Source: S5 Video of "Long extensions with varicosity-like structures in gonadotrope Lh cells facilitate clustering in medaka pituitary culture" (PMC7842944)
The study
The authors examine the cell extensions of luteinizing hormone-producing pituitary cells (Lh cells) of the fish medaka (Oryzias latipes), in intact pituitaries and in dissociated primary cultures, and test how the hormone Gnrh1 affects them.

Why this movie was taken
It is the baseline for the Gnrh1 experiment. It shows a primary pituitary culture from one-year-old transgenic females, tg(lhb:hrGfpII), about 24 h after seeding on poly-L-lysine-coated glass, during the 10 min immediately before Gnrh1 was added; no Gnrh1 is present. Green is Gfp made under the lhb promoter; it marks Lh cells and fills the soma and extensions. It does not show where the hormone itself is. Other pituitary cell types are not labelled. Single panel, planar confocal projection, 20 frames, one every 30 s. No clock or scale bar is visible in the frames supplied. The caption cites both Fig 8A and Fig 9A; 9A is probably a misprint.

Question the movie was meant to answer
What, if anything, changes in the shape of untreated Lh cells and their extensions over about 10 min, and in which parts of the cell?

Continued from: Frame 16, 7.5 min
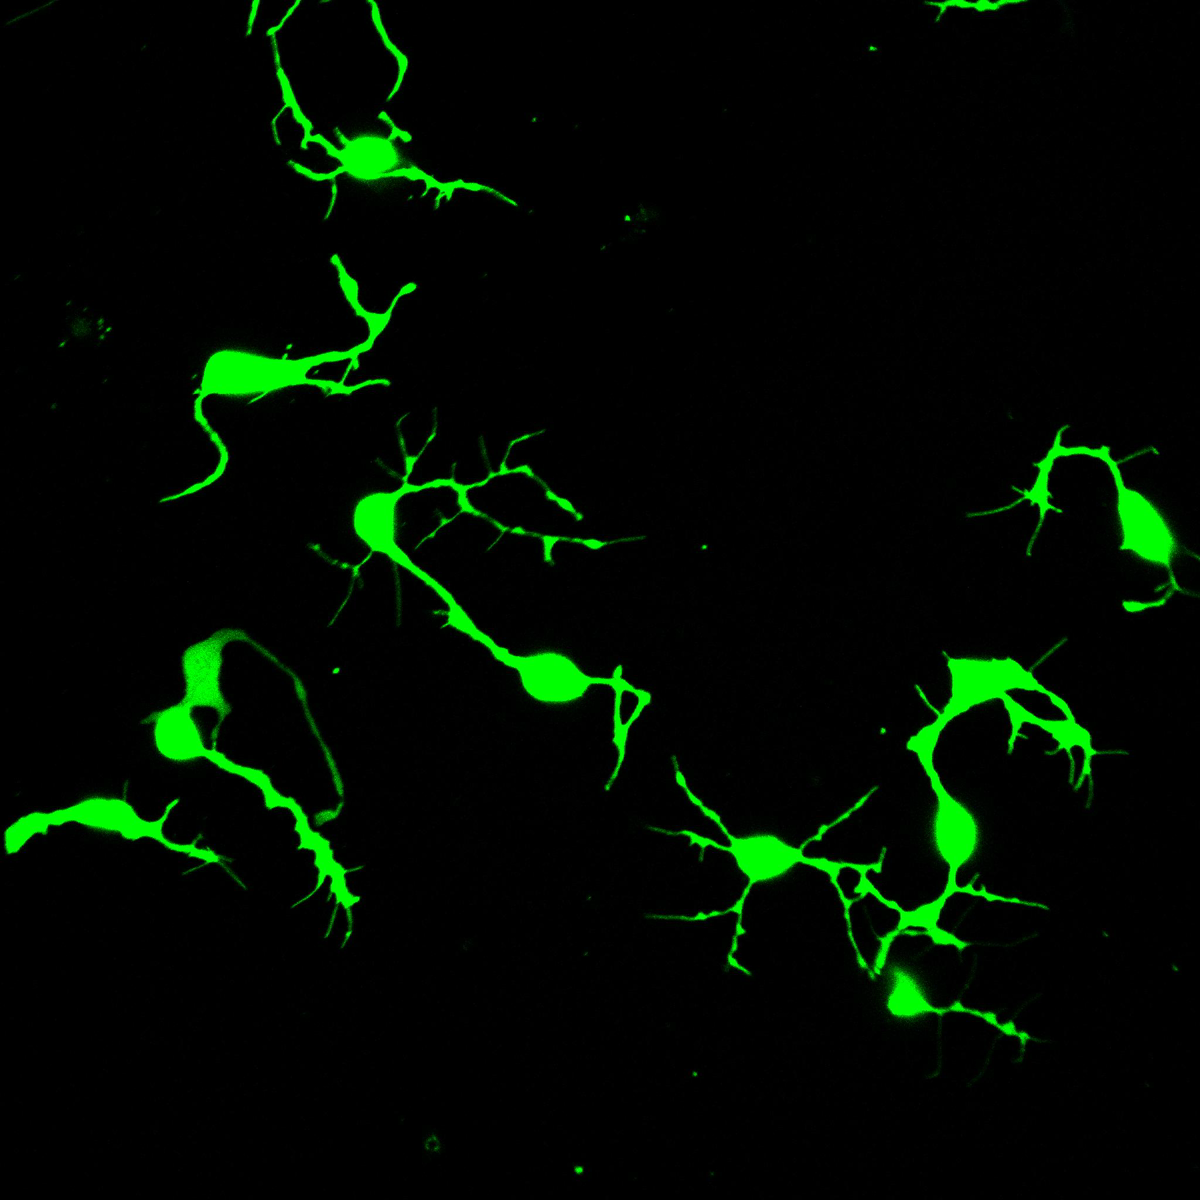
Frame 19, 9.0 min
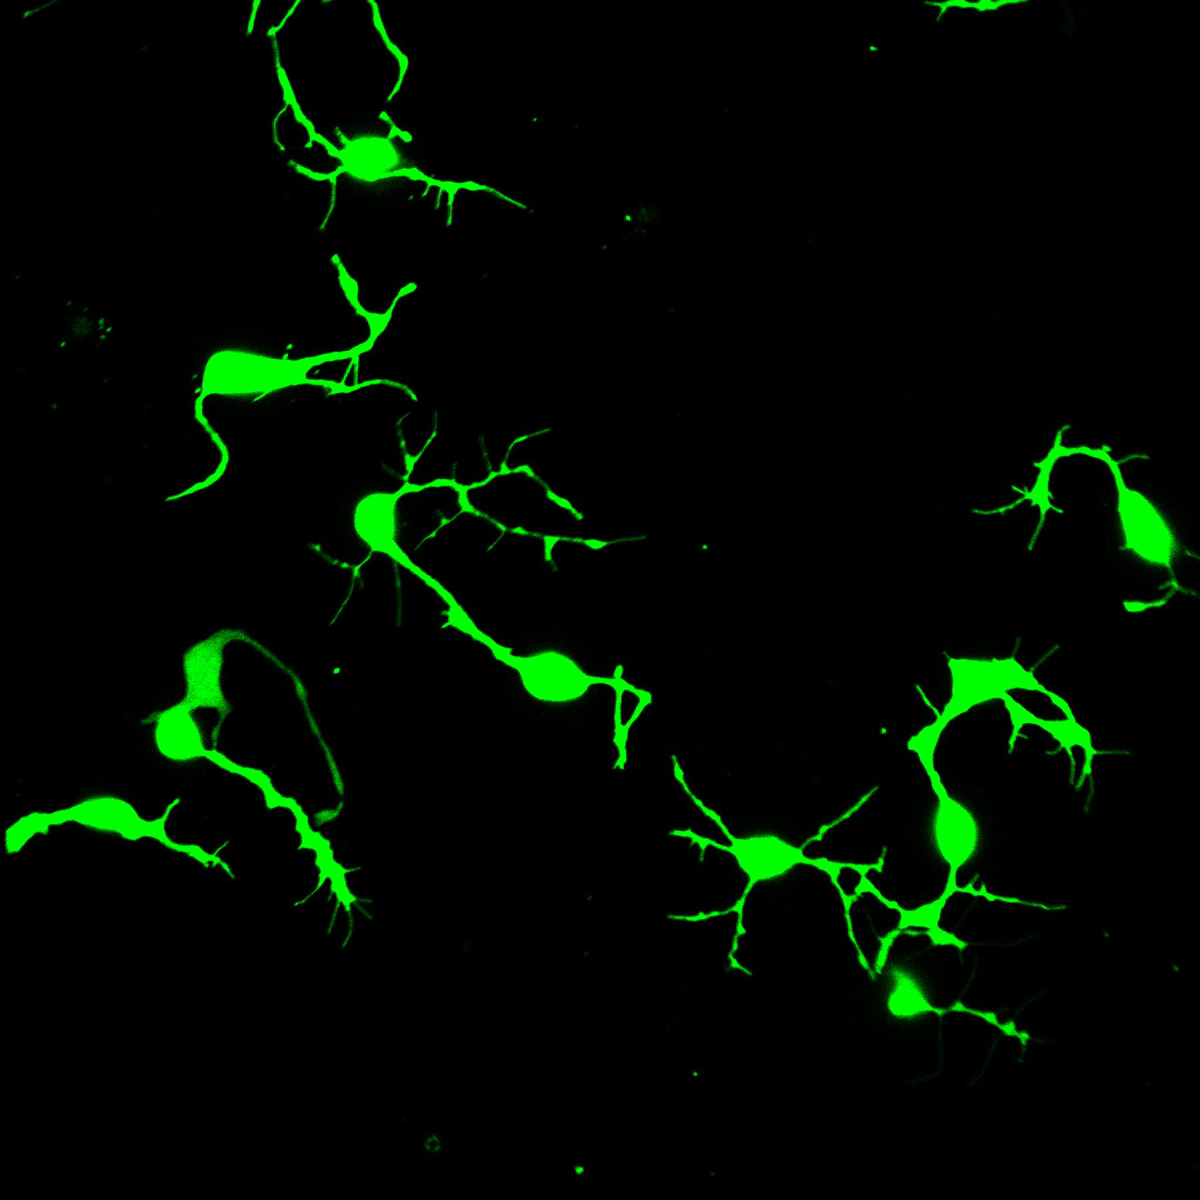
Without Gnrh1, the Lh cells still remodel mainly their fine endings, and growth and withdrawal remain locally controlled. The multipolar cell draws in both side branches that had grown on one flank, while its other branches barely move. That match could reflect shared local tension or actin supply, or coincidence; it is no sign of cell-wide retraction.

Fine tips elsewhere fail again: the looped process swings its tip to the opposite side by 8.0 min, then collapses it to a small foot. The spindle cell loses its long filament and its splayed side hairs, then puts out a single new side hair by 9.0 min. The curved-process cell's longer hair grows until 8.0 min, then kinks and shortens. Weak anchorage remains the simplest reading.

Growth continues meanwhile. The forked cell above the central pair lengthens and curves a lower branch toward the upper central cell's hairs, without visibly meeting them; guidance cannot be inferred. Its upper arm also drops a fine strut that reaches that lower branch by 9.0 min, beside an older one, so protrusions of one cell can meet each other. The uppermost cell lengthens several hairs, its arching process stays apart from the stub, and the kink in its thick process eases. Other shafts and the somata hold.

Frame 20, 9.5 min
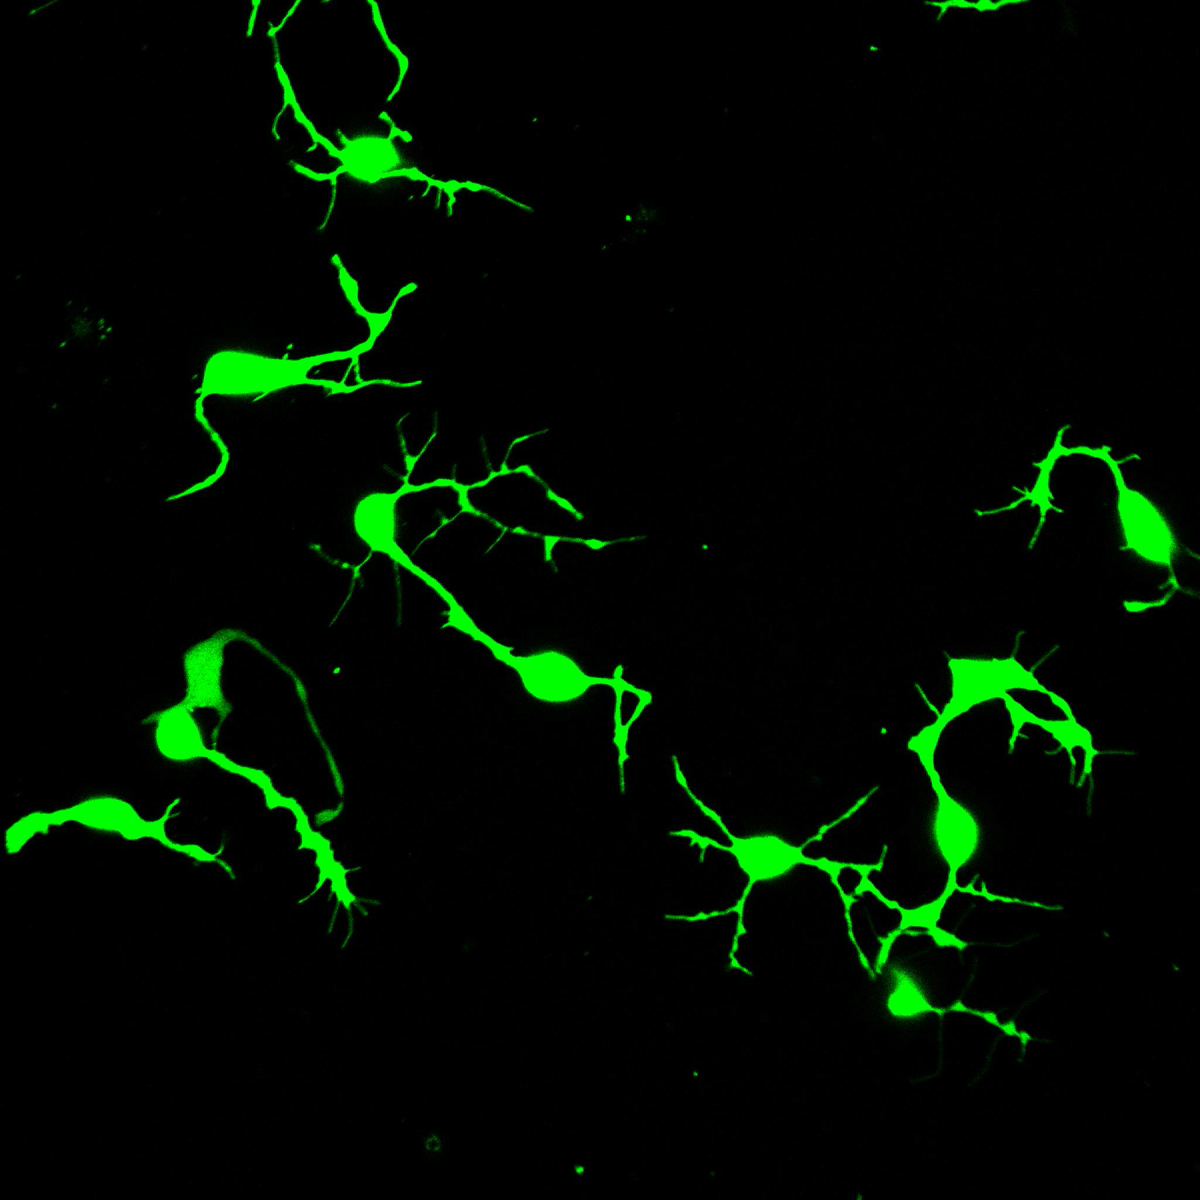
In this last half-minute before Gnrh1, the Lh cells still remodel mainly their fine endings. The looped central process regrows a straight filament from its blunt foot, about a third of a soma length in 30 s, so a collapsed ending remains competent to extend again. That suits rapid actin reassembly at a persisting site, though Gfp cannot show it.

The forked cell swings its curved lower branch outward and straightens it, away from the upper central cell's hairs. Its earlier approach therefore led to no lasting contact, and this longer branch also seems loosely attached. The uppermost cell shortens two side hairs while slightly lengthening its long tip, and its kinked thick process is almost straight again; the upper central cell barely changes.

Across the baseline, somata and most main shafts stay stable while many thin endings grow, bend and withdraw out of step; one thick process bent near its soma for about 3 min and recovered. A Gnrh1 effect would have to stand out from this, for example as sustained, coordinated growth or lasting changes in the shafts or somata.

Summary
Lh cells normally secrete Lh when hypothalamic Gnrh acts on them. Isolated here without Gnrh1, they kept stable somata and mostly stable shafts while their thinnest endings remodelled within 30 s to a few minutes. By 1.5 min some tips were growing as others withdrew. From 3.0 to 4.5 min the spindle cell near the edge lost, regrew and shortened its filament, and two joined hairs between the central somata separated by 4.0 min. From 4.5 to 6.0 min, branches of one cell moved in opposite directions. From 6.0 to 6.5 min the looped central process grew by about two-thirds of a soma length; it then swung its tip, collapsed it by 9.0 min and regrew in the last half-minute. The uppermost cell's long tip shortened until about 4.5 min but was back to its starting length by 9.5 min. One thick process on that cell kinked near the soma at 6.0 min and was nearly straight again by 9.5 min. Local actin assembly, pulling against weak adhesion, probably drives the tip movements, but Gfp reports only shape. Across fifteen tracked tips, growth steps were uncorrelated on average; coordinated, cell-wide growth or retraction never appeared.

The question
Untreated Lh cells change shape over about 10 min, mainly in fine side hairs and terminal tips, which grow, bend and retract out of step. The clearly outlined somata keep their area within about 3%, and most thick shafts and branch points keep their form; the exception is the uppermost cell's thick process, displaced by nearly its own width at 6.5 to 7.5 min. The intermediate frames are essential, because many reversals leave little net change: the uppermost cell's tip at 0.0, 4.5 and 9.5 min, and the looped process at 6.0, 7.5 and 9.5 min. The movie answers clearly where change occurs, but only partly how much. It shows one field without a scale bar, saturated somata could hide internal changes, and thin tips may leave the plane. Ten minutes may also be too short for shafts: in the study's 17 h culture movie, connected somata draw closer over hours. This movie cannot show the effect of Gnrh1.

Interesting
1. Collapsed endings regrow from the same sites, notably the looped process and the spindle cell. Lasting actin-nucleating or adhesive patches could remain there. The reuse is clear in these cells; the cause is a guess. Imaging Lifeact with an adhesion marker, with and without Arp2/3 or formin inhibitors, would test it.

2. Contacts are brief. The hairs between the central somata meet from 2.5 to 3.5 min. The arching process is apart from the stub at the uppermost soma at first, touches it from 3.5 to 7.0 min while its tip slides along it, and is apart again from 7.5 min. The dim cell's ending stays close beside its neighbour's shaft throughout but loses its thin bridge by 4.5 min. Nearness therefore lasts longer than touch. The separations are clear; whether anything passes between cells is unknown. Cadherin staining, z-stacks with a membrane dye, or calcium imaging during contact would distinguish adhesion, coupling and overlap.

3. The uppermost cell's thick process kinks near its soma while its far tip, which had drawn back, advances to touch the hooked process beyond it by 7.0 min. Slack or compression in a shaft could do this, or two overlapping processes could be slipping. The kink is clear and the cause a guess. Labelled microtubules with multicolour cell labelling would decide.

